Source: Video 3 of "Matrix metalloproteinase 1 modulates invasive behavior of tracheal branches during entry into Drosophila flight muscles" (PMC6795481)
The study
The authors image living Drosophila pupae to study how tracheal (air tube) branches enter the indirect flight muscles, and test what matrix metalloproteinase 1 (MMP1) made by tracheal cells does in this process.

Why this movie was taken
It compares a control pupa (top row) with a pupa in which Mmp1 is knocked down by RNAi in tracheal cells only (bottom row, btl>Mmp1 RNAi(2)). Both are dorsal views of the dorsal-longitudinal flight muscles, which receive tracheal branches from the medioscutal air sacs. Columns, left to right: merge, tracheal channel, muscle channel. Palmitoylated mKate2 (green in merge) labels tracheal cell membranes; Myofilin-GFP (magenta in merge) labels muscles. Single channels are grey. Confocal z-stacks of about 100 µm were taken every 10 min for 14 h; the printed clock runs from 00:00 to 14:00 h, with 00:00 at 48 h after puparium formation. Scale bars 20 µm. The file has more distinct frames than this interval predicts; the reason is not stated.

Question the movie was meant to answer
How do tracheal branches and flight muscles change over this period, and does tracheal Mmp1 knock-down make any difference?

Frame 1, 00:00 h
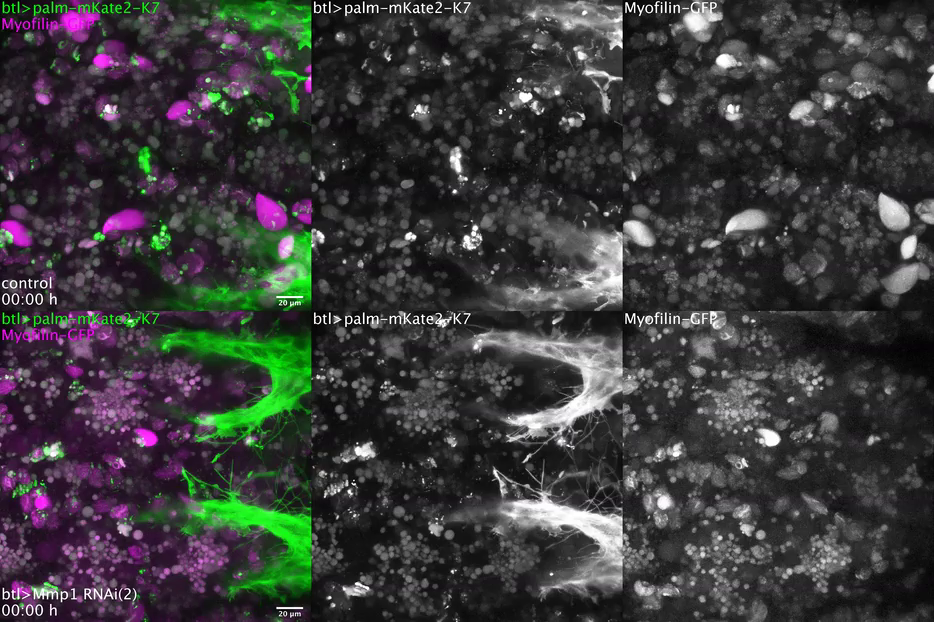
The indirect flight muscles power the wingbeat and need a dense oxygen supply. Tracheal cells deliver it: branches from the medioscutal air sacs grow over the dorsal-longitudinal muscles, and from other work they then enter the muscle fibres to bring air close to the mitochondria. Muscle-derived FGF (Branchless), acting on the tracheal receptor Breathless, is known to attract such branches. MMP1 is a secreted or membrane-associated protease that can cleave matrix, so the knock-down asks whether tracheal cells need their own MMP1 to advance and invade.

At 48 h after puparium formation, the tracheal epithelium is still confined mainly to the air-sac side in both pupae. In the knock-down, thick tracheal projections bear many fine, filopodia-like extensions reaching into the space between them, so losing MMP1 has not prevented protrusion. The control shows less tracheal tissue, some of it blurred, but one starting frame cannot separate genotype from depth or slight differences in stage.

No Myofilin-GFP-labelled fibres are recognisable yet. Most of the field is rounded bodies and granular clusters visible in both channels, probably autofluorescent fat-body cells and their granules; the brighter, Myofilin-channel-dominant ovals are of uncertain identity.

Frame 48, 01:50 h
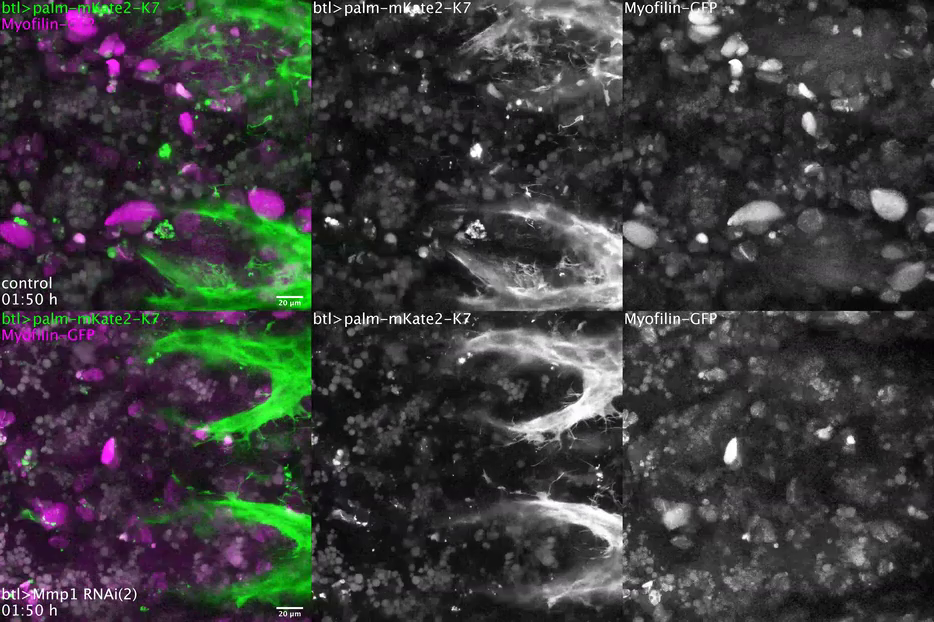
The control trachea is spreading fine branches over what is probably the flight-muscle surface. In the upper projection a few faint lengthwise processes can be made out by about 00:10 h, and by 00:30 h short, branched processes also lie in the open area of the lower projection, whose two arms become distinct by about 00:50 h. Both patches then become more extensive. These processes probably explore the muscle surface in response to a muscle attractant such as Branchless. Some of the gain could be tissue coming into focus, because this region began blurred. A faint, smooth Myofilin-GFP haze now lies in the same areas, perhaps the first muscle signal, though no fibres are resolved. The timing fits, because in other work Myofilin is undetectable at 30 h and enters the thick filaments from 48 h after puparium formation (PMC6005683).

In the knock-down, the thick arms hold their positions and the area they enclose gains no comparable meshwork. A few long filopodia cross the inside of the lower arch at first, but most are gone by about 00:50 h. The long filopodia between projections also shorten and thin out, although dynamic protrusions remain. This is consistent with reduced branching without tracheal MMP1, but stage or depth could also account for it; invasion cannot be judged yet.

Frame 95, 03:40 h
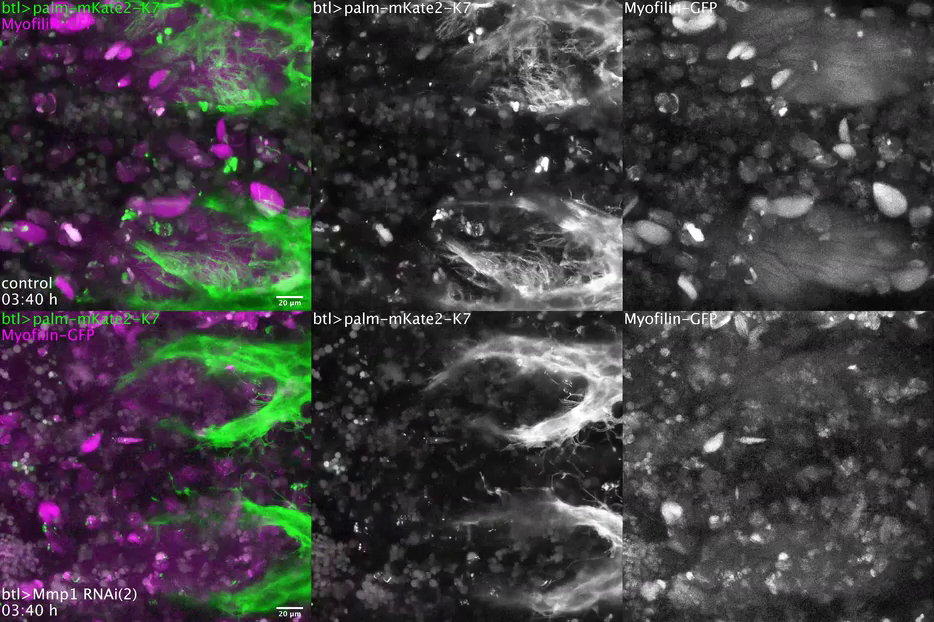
The control flight muscles are building up Myofilin, a protein of the thick filaments, while tracheal branches cover them. The faint haze has become two brighter, broad bodies with tapering ends, and from about 03:00 h fine lengthwise lines run through the lower one, probably bundles of myofibrils. This confirms the haze as muscle. The tracheal meshwork now overlies these fibres. It thickens gradually, first as a coarse net, then as dense tufts of fine branches, many running roughly along the fibre. Repeated branching over the muscle best explains this, although co-location in a projection does not prove entry.

In the knock-down, the arms still enclose largely empty areas. A few fine processes line the inner edge of the upper arch, and by 03:40 h a single short side branch drops from one arm of the lower projection across the area it encloses. Long filopodia reappear near the lower projection, so the earlier shortening was probably turnover rather than steady loss. Protrusion therefore continues without a comparable branched network. However, Myofilin-GFP remains only a diffuse haze here; because the RNAi is tracheal, a younger stage or greater depth could contribute.

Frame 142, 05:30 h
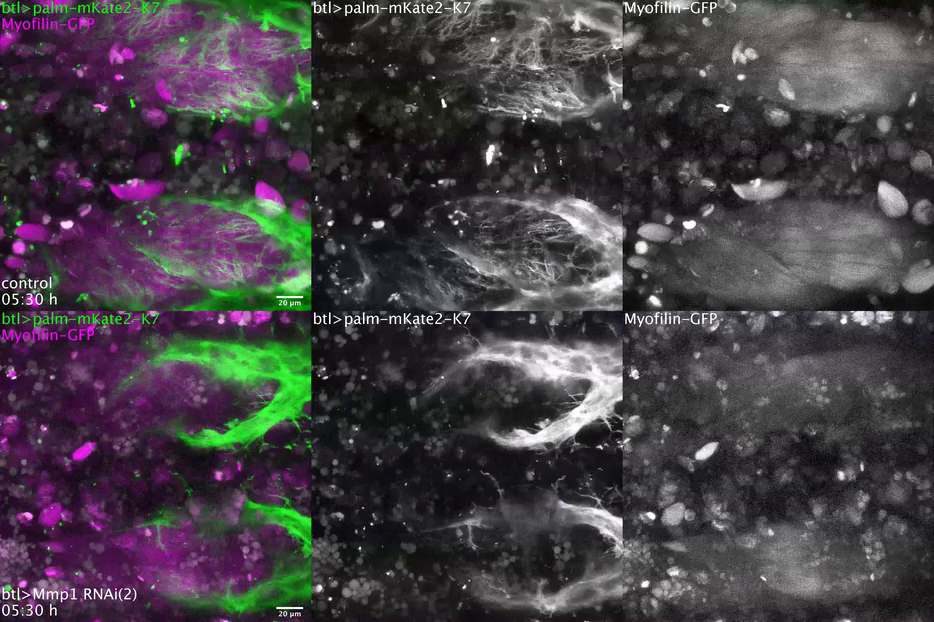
The control tracheal cells are extending their network along the growing flight muscles. In the upper muscle the compact tufts open into longer, distinct branches running roughly along the fibre. In the lower one, fine branches progressively bridge the open area between the arms, and by 05:30 h most of them also run lengthwise. From about 04:00 h more tracheal processes appear over its far end, growing there or coming into focus. The muscles' Myofilin-GFP brightens, and their lengthwise lines sharpen. In other work the number of myofibrils is already fixed by this stage and each one thickens (PMC6005683), so the rise probably reports thick-filament growth in existing myofibrils. Alignment with these lines would suit growth between myofibrils, but still does not prove entry.

In the knock-down, Myofilin-GFP now brightens into broad, faint muscle bodies, clearest in the lower one. The control already had a meshwork when its muscle was about this faint, so a younger stage is a weaker explanation for the missing branches. The thick arms still border mostly empty muscle areas, but branching has begun: the side branch from one arm of the lower projection lengthens and forks, and short processes leave the opposite arm from about 03:50 h. Branched filopodia keep probing outside. This suggests tracheal MMP1 is needed less for protrusion than for spreading over or into muscle.

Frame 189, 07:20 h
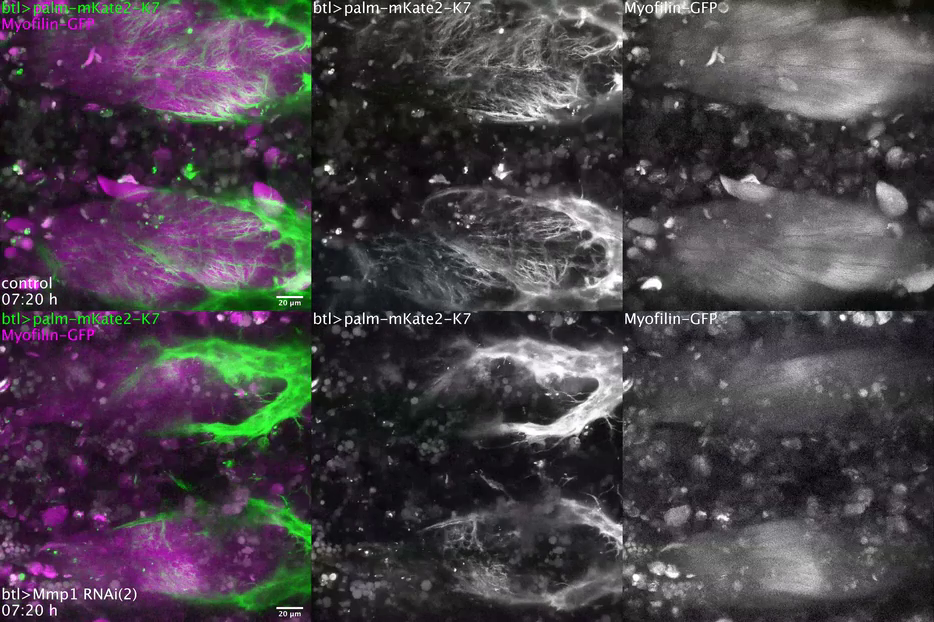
The knock-down trachea is now clearly branching over its flight muscle, more sparsely than in the control. From about 06:00 h two small tufts of fine processes emerge over the brightest part of the lower muscle, one around the earlier side branch and one beside the opposite arm, and both are distinct by 07:20 h. The upper arch thickens inward with only faint branching beyond it. Mmp1 knock-down therefore reduces or delays branching rather than abolishing it, perhaps because some MMP1 remains or other proteases help. Overlying fat-body-like cells also thin out here, so part of the tufts may have been uncovered. Filopodia persist along the outer edges.

The knock-down muscles brighten and the lower one shows lengthwise lines, so thick-filament assembly proceeds despite sparse tracheation. In the control, Myofilin-GFP strengthens further and fine branches become denser and reach farther along both muscles. The control air-sac side opens into separate thick roots feeding these branches, suggesting that epithelium is being remodelled into them. Depth of invasion remains unresolved.

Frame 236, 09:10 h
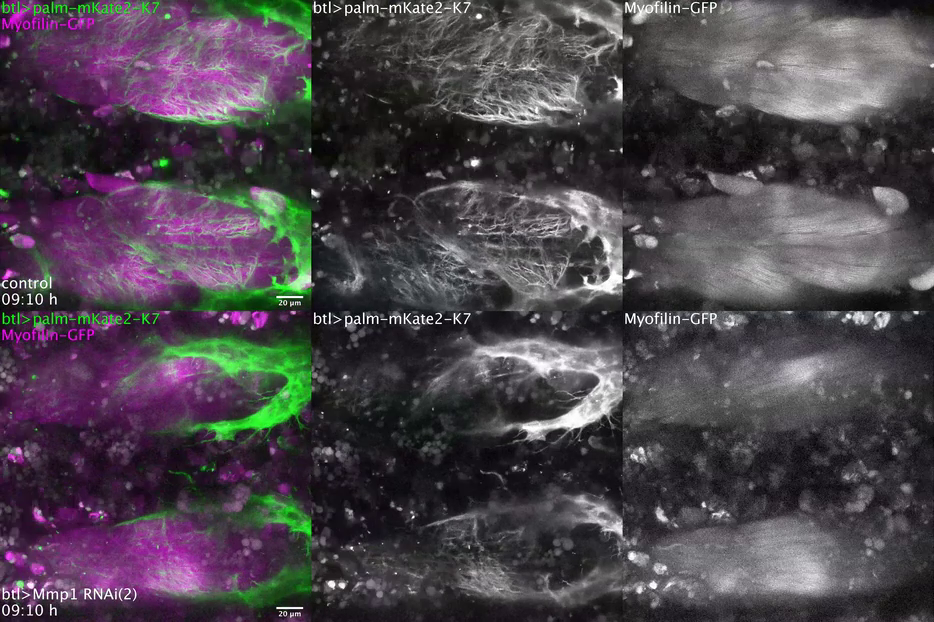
The control trachea is consolidating a network that already runs along the muscle's contractile lattice. The lengthwise order reached by about 05:30 h persists, and over the lower muscle the mesh resolves by about 08:10 h into rows of long, separate, nearly parallel branches, while the upper tufts sharpen into distinct branches. Growth now looks more like sharpening and extension than new spreading. Meanwhile Myofilin-GFP strengthens and dark lengthwise seams sharpen in both muscles. These seams are probably gaps between myofibril bundles. They could guide or hold branches, but the rows do not consistently overlie them in this projection, so guidance and entry stay unproven. More tracheal tissue also becomes distinct at the lower muscle's far end.

In the knock-down, the lower tufts widen. The one beside the side branch stays loose and irregular, whereas branches beside the opposite arm now run mainly lengthwise. From about 08:30 h fine processes also appear over the far half of this muscle, separate from the tufts. Fine branches fan out from the upper arch over its brightest muscle, and filopodia probe the still largely empty area inside that arch. Branching is therefore slow and sparse rather than directionless. In its brightest part the lower muscle's Myofilin-GFP is about as strong as the control's, so immature muscle is a weak explanation here.

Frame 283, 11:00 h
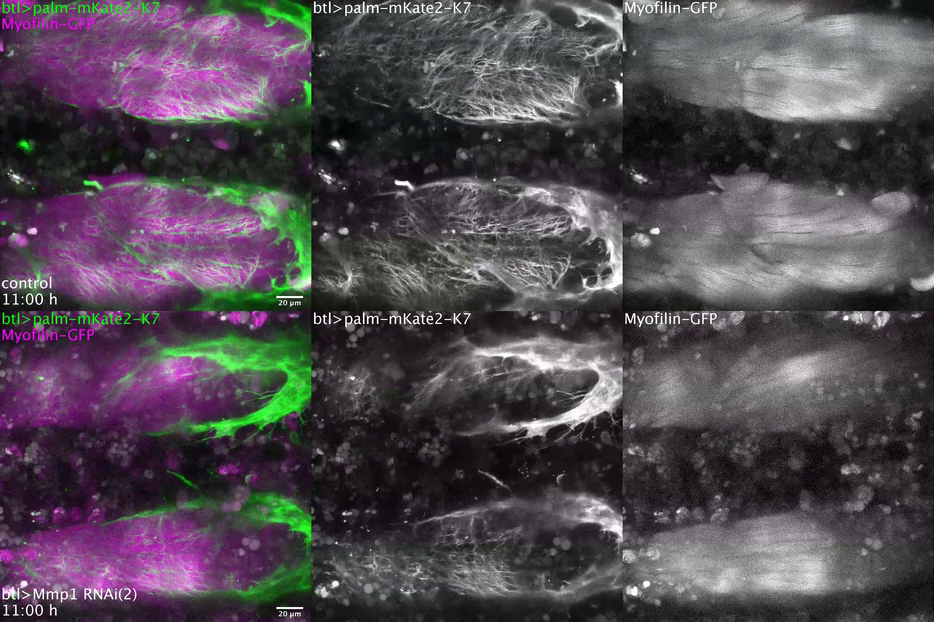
The control trachea is now mostly filling in and extending an established network. The parallel rows over the lower muscle keep their positions, while finer branches become distinct between and beyond them. Toward the far end, a blurred tracheal patch gradually resolves into a fan of long branches. The same framework persists for nearly two hours, which suggests these branches are stabilised, perhaps by matrix or by the muscle around them. Myofilin-GFP becomes brighter and more even along both muscles, consistent with continued thick-filament addition.

In the knock-down, branching continues slowly. The near tufts over the lower muscle broaden, the scattered processes over its far half gather into separate curled clusters, and the fan from the upper arch lengthens modestly. By about 10:00 h a separate small patch of fine processes becomes distinct at the far end of the upper muscle, perhaps from another tracheal source or deeper branches coming into view. Filopodia still cross the nearly empty area inside the arch without forming a network. The lower muscle's middle is now clearly lined and at least as bright in Myofilin-GFP as the control, yet its branches remain sparser, so muscle immaturity does not explain the defect well.

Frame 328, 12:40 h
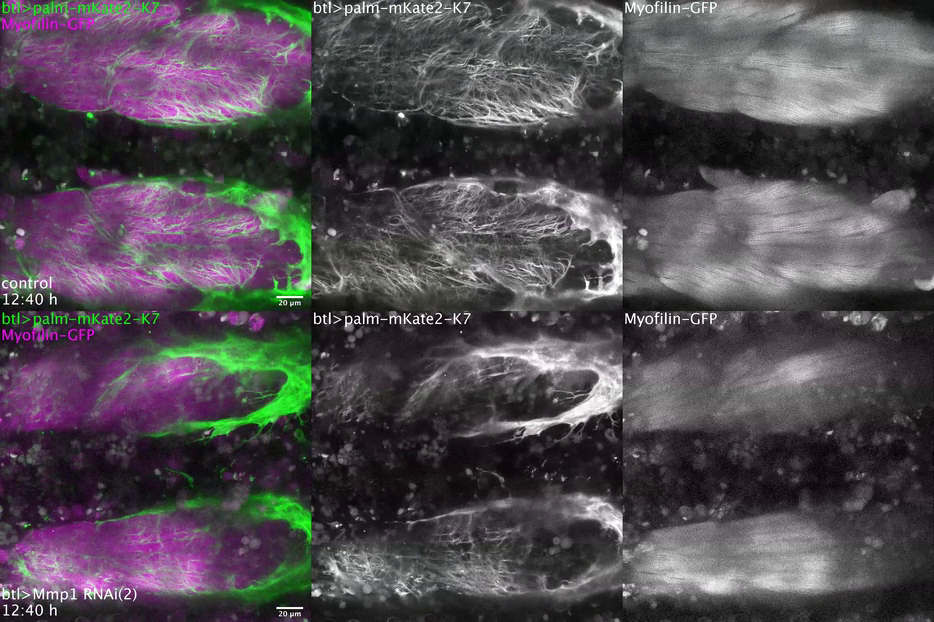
The control trachea is closing the remaining gaps in its network, so nearly the whole visible muscle surface now carries fine branches. The diagonal arm that has crossed the lower muscle since about 03:00 h now remains as a narrower, branched stem, and fine side branches fill the sparse zone between the near and far networks around it. This suggests that broad epithelium has been converted into a branched stem with fine outgrowths. Branches also become visible toward the far end of the upper muscle. The older rows stay in place, so coverage now grows mainly by infilling. Myofilin-GFP has stopped rising over most of both muscles while lines and seams stay clear, so thick-filament loading may be levelling off, although bleaching could hide a further rise.

In the knock-down, branching continues but stays patchy. The far end of the lower muscle gains coarse, irregular tufts, whereas the near branches keep their lengthwise course and a few straighter ones sharpen beside the upper arch. Alignment is therefore possible with reduced MMP1. The area inside that arch remains nearly empty. The lower muscle keeps strong Myofilin-GFP and clear lengthwise lines despite this sparse supply, suggesting that reduced tracheal MMP1 limits coverage more than it limits myofibril maturation.

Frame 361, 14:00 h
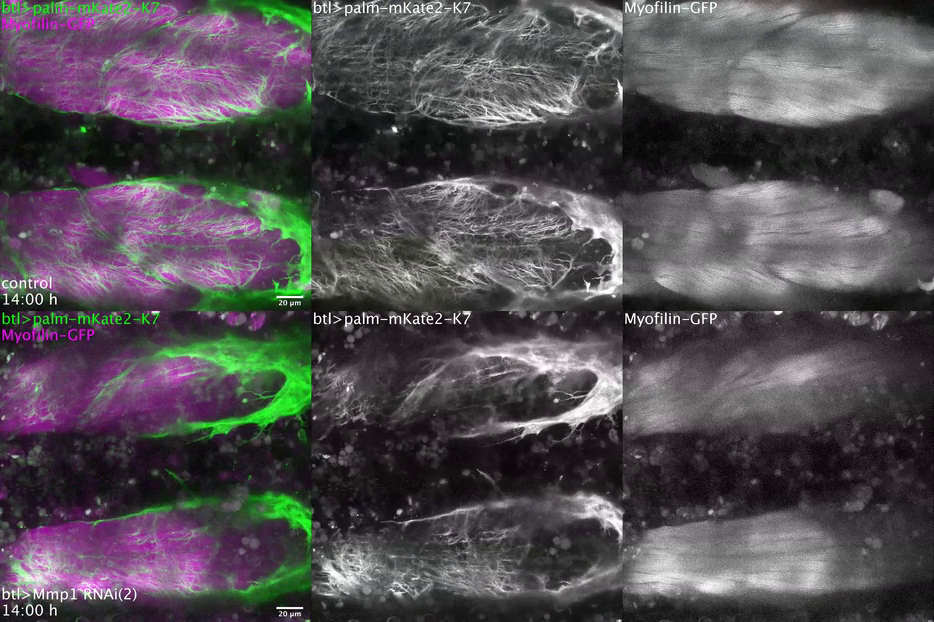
The control trachea has reached a near-steady state: its rows, cross-running stem and forked roots near the air-sac side keep their positions, and only the far end of the upper muscle still gains a few fine branches. Myofilin-GFP stays level and its seams remain clear, consistent with a stabilised network on maturing muscle.

The knock-down trachea is still adding branches late. Irregular tufts at the far end of the lower muscle become denser and brighter, and the patch at the far end of the upper muscle gains fine processes, though changing depth may contribute. The near branches hold their lengthwise course. The area inside the upper arch still holds only a few thin protrusions.

Over 14 h, both tracheae protruded and the muscles of both pupae gained Myofilin along lengthwise lines, but only the control formed continuous coverage. Tracheal MMP1 therefore probably promotes efficient spreading over or into muscle, perhaps by loosening matrix or altering signalling, rather than protrusion or alignment. One pupa per genotype, incomplete knock-down and unresolved depth limit that inference, and invasion itself remains unproven here.

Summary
Developing flight muscles need oxygen, which tracheal cells bring by branching from the air sacs. At 00:00 h both tracheae lay mainly toward the air-sac side, and no muscle fibres were recognisable. Fine control branches were visible by 00:10–00:30 h, and by 03:40 h a meshwork covered muscles with faint, lengthwise-lined Myofilin-GFP. The branches ran mainly lengthwise by about 05:30 h, resolved into separate rows from about 08:10 h and then held their positions, while infilling left nearly continuous coverage by 14:00 h. Myofilin-GFP rose until about 11:00 h and then levelled off over most of the muscle. Other work finds that myofibril number is fixed before this period (PMC6005683), so the rise reports maturing myofibrils rather than new ones.

In the Mmp1 knock-down, thick arms and filopodia were present from the start, but only a single side branch crossed the lower muscle area by 03:40 h. Two sparse tufts grew there between about 06:00 and 07:20 h, and separate processes appeared over the far half from about 08:30 h. By 14:00 h the far-end tufts were dense, yet the air-sac-side areas remained nearly empty. The muscles still brightened and gained lengthwise lines.

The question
The movie answers this partly. Control branches spread early over muscle, run along it and cover it almost completely while Myofilin-GFP rises. With tracheal Mmp1 knocked down, branching starts hours later and stays patchier, although protrusion continues and the near branches over the lower muscle reach similar lengthwise alignment. The frames at 03:40, 07:20 and 14:00 h show this best. Muscle stage explains little of it: Myofilin-GFP in the middle of the knock-down muscles reached half its final level at about 6 h, against about 5–5.5 h in the control, and the lower muscle's middle became at least as bright as the control's. The upper muscle stayed dimmer, so depth may still contribute. MMP1 therefore probably promotes spreading over or into muscle. Projections cannot show invasion itself, and one pupa per genotype cannot show how reproducible the difference is. In the study's companion lateral movie, a knock-down pupa does spread many branches over its dorsoventral muscles by 14 h, so coverage this poor is not inevitable.

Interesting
1. The nearly empty air-sac-side areas in the knock-down coincide with dim Myofilin-GFP. In the lower muscle the signal falls by half over about 25 µm at 14:00 h, and a drop at this place was already present at 05:30 h, before much branching on either side. Poor tracheation is therefore unlikely to be its only cause; deeper muscle, overlying tissue or local immaturity could contribute. The overlap is clear but its cause is not. Optical sections and an independent muscle marker would separate these explanations.

2. The densest late knock-down tufts lie at the far end of the lower muscle, separate from the near tufts and away from the visible air-sac arms. Myofilin-GFP also rises late there, reaching half its final level at about 08:20 h. Another tracheal source could be supplying muscle as it matures, or deeper tissue could have come into view. I am confident of the gain and unsure of its origin. Photoconverting individual tracheal roots, with volume tracing, would test this.

3. Rounded, fat-body-like bodies thin out in both pupae while branches become visible, to roughly a third or fewer of the starting number. They could obstruct or signal to tracheae, or merely hide them. The thinning is clear, but cell identity and any causal role are uncertain. A fat-body marker, combined with genetically delayed fat-body dispersal, would distinguish these possibilities.

